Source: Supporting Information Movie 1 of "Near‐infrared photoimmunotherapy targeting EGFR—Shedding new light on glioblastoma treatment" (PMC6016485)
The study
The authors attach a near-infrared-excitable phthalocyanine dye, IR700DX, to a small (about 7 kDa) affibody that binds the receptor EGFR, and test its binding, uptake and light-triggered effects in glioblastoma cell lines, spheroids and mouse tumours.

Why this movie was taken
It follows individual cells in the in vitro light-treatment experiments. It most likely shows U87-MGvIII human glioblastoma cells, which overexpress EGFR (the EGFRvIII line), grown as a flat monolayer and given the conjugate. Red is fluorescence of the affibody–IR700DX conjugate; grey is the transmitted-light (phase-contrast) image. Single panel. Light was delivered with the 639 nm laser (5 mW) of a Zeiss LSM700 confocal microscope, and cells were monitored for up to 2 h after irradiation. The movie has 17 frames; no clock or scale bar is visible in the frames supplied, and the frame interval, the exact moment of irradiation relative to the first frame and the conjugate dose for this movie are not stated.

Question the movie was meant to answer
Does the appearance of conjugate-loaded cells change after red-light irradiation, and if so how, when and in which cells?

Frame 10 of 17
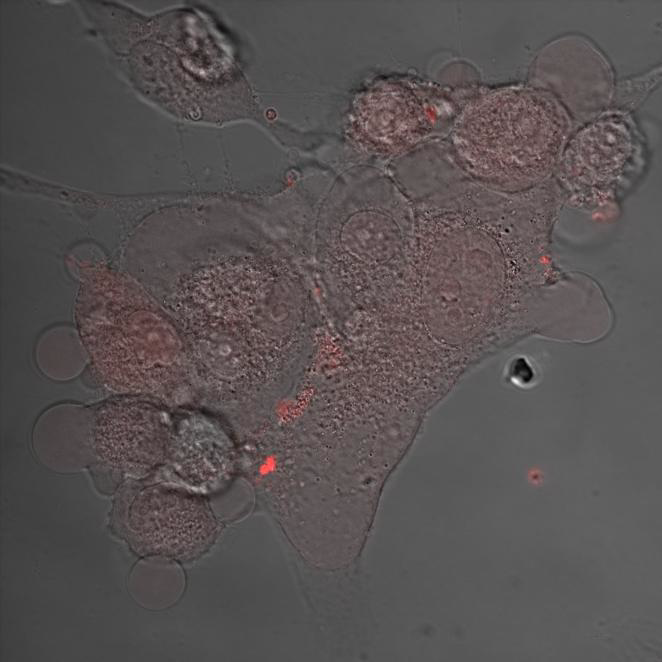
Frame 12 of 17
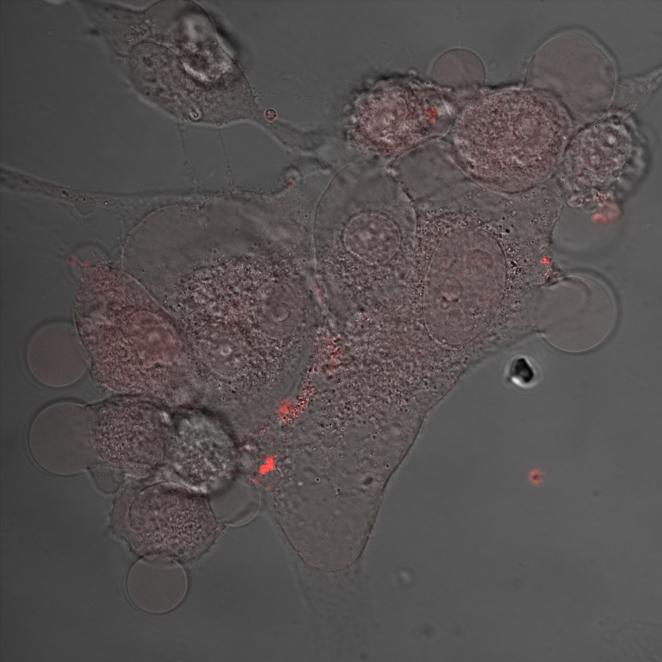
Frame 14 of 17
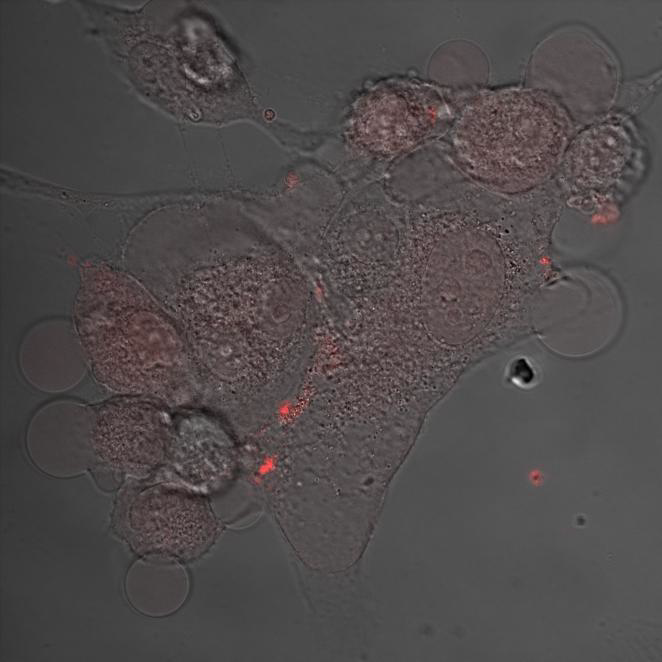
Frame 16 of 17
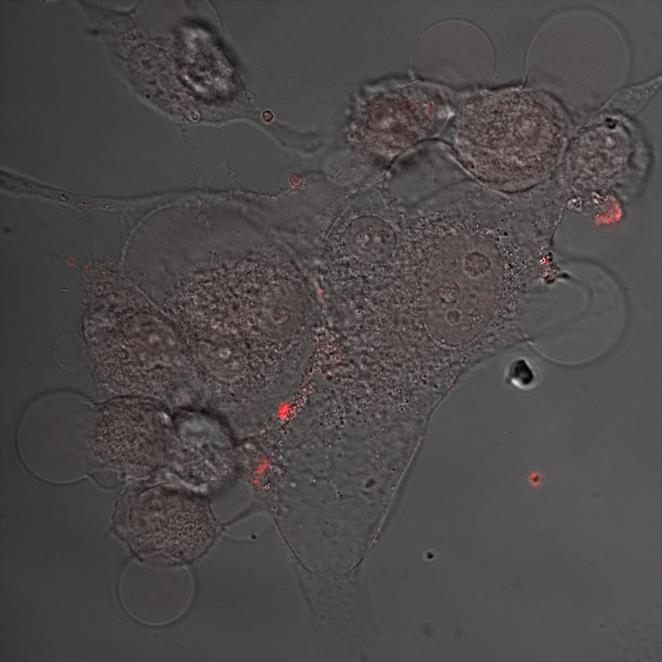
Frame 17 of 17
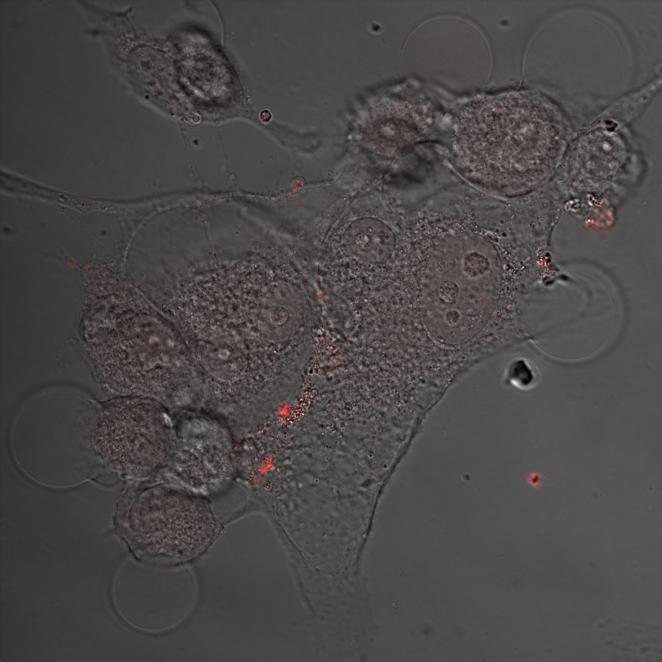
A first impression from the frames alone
The central cell loses conjugate while its balloon stays inflated and still grows. Frames: between frames 14 and 16 the diffuse conjugate in cytoplasm, extension and balloon drops clearly, yet the balloon outline stays smooth and expands, with growth stopping only by frame 17. The round-nucleus and spindle-shaped cells instead lose signal and turgor together. Known: pores that pass small solutes while retaining larger ones cause colloid-osmotic swelling. Inference: the membrane may pass the roughly 7 kDa conjugate before it tears, giving two separable stages, leak then lysis. A conjugate fragment, free dye or dye quenching could also account for the drop, and focus changes at the same time.

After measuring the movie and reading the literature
Dying cell's dye loss follows field-wide change
A light-damaged brain tumour cell dims while its balloon stays full, but nearly all of its neighbours change faster in the same late frames, and the movie cannot show that dye leaked through the membrane before the cell burst.

What cannot be tested comes first. The claim that the membrane passes the conjugate before it tears needs size markers, an entry dye, z-stacks and a clock. The movie has none, and it concerns one cell in one movie.

When glioma cells carrying the EGFR affibody-dye conjugate are lit with red light, they swell and push out smooth balloons. From frame 15 to 16 the large central cell dims: cytoplasm x0.65, extension x0.57, balloon x0.38, while the balloon's radius rises from 47.5 to 52.75 px and then stops. A free fluorescent particle barely changes (40.0 to 37.7), so this is no gain step. That part of the observation stands.

The loss is not a private event of this cell. Against its own earlier decay, each of 6 of 8 other cells dims 3.3 to 16.9 frames' worth in that interval; two do not, one dim cell and one already emptied. The central cytoplasm (4.7-5.9), extension (2.6-4.4) and nucleus (2.9-3.9) fall inside the neighbours' range. Texture in 5 of 5 other cells changes by 2.5-5 earlier frames' worth, while debris does not change. Three of 3 other measurable blebs also grow in a jump.

Why the field jumps is open. A lengthened acquisition interval would do it. Against that, Fig. 2b, captioned 1 h, looks most like frame 9, and with monitoring up to 2 h even spacing is plausible. A real late acceleration would do it as well.

Water entry dilutes bleb contents: r^-3 predicts 0.66, 0.68 and 0.54 for three other blebs; observed 0.70, 0.80 and 0.59. Two measurements go against dilution alone: the central balloon (0.38 against 0.73, though stored on coarse colour levels, 4.0 then 1.5) and the upper-right bleb at frame 17 (0.42 against 0.85). Decay or leakage must be added.

Central nucleoli sharpen in the same frames (0.092 to 0.165), and the central texture changes most. Soluble protein may be leaving at the same time, which would speak for a non-selective leak or lysis; focus may contribute. Balloon growth ends in or after the same interval, so the order of leak and arrest cannot be read.

The paper reports swelling, blebs and release of cellular content. Swelling then rupture under IR700 is known, and permeability before lysis is established in pyroptosis. I judge the two-stage claim unsupported and the dimming balloon an ordinary part of this known death.

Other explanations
1. Selective leak of the small conjugate before tearing (reader's claim), about 8%. For: dim but full balloon at 16-17; central balloon loss (x0.38) exceeds dilution (x0.73); upper-right bleb x0.42 against 0.85 at 16-17 while still enlarging. Against: cytoplasm, extension and nucleus are within the neighbours' speed-up; balloon growth stops in or after the same interval, so order is unreadable; no size marker.
2. Ordinary lysis or a non-selective leak in the 15-16 interval, with the balloon left as a round ghost, about 15%. For: nucleoli sharpen, the central texture changes most (0.62 and 0.57), growth stops; the spindle cell lysed in the same interval. Against: balloon outline still taut; cytoplasmic loss not faster than neighbours on its own decay scale.
3. Focus or gain change alone, about 7%. For: about 1.1 px shift at frame 16, balloon rims soften. Against: debris texture 0.317 then 0.312; free fluorescent particle 40.0 then 37.7; but glass-level debris does not test focus higher up.
4. Bleaching alone: cannot explain the simultaneous jump in bleb growth.

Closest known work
Nearest: PMC5732807 (opened, passages): 3D phase microscopy of antibody-IR700 photoimmunotherapy; cells swell, some bleb, then rupture, with volumes. Same sequence; no conjugate-loss readout.
PMC5682879 (opened, passages): in pyroptotic macrophages permeability and swelling are separable from lysis. Same two-stage idea with proper markers; different death pathway.
PMC6294780 (opened, passages): balloon-like protrusions coincide with loss of membrane integrity in pyroptosis.
PMC7576828 (opened, passages): HER2 affibody-IR700; swelling, blebs, rupture.
PMC8780306 (opened, passages): same EGFR affibody; no bleb time course in passages read.
PMC3217904 (opened, passages): protein release through oncotic pores on serum withdrawal.
PMC8293990 (opened, passages): swelling and blebbing of U87 cells in pyroptosis; pore blocking with PEG.
PMC10611922 (not opened, abstract): no size limit on proteins released in pyroptosis.
Left as new: only the untested order of conjugate loss and bleb growth stop in one cell.

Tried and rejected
My first reading, that a 6-7-fold longer interval fully explains the step, is narrowed: the texture test gives 2.5-5 frames, individual cells spread 3.3-16.9, and Fig. 2b timing fits even spacing. At 16-17 the spread is also wide: left 7.5, bottom 7.3, upper round 6.7, round-nucleus 5.2, top-left-of-cluster 13.2, spindle 2.4, central cytoplasm 2.2; texture equals about 2.7-5 frames in 4 of 5 other cells, more than 6 in the upper round cell. The bottom cell's figure varies 3.4-8.5 with the baseline chosen, the left cell's 6.6-11.5. Before frame 16 three other blebs dim less than r^-3 predicts in most steps, so dilution is only approximate. Global gain step: rejected by the free particle. Circle fits for the spindle bleb after collapse and the upper-left cluster bleb were unreliable and unused (a check failed). Top-left registration in a check failed at frame 16 and was redone in a check.

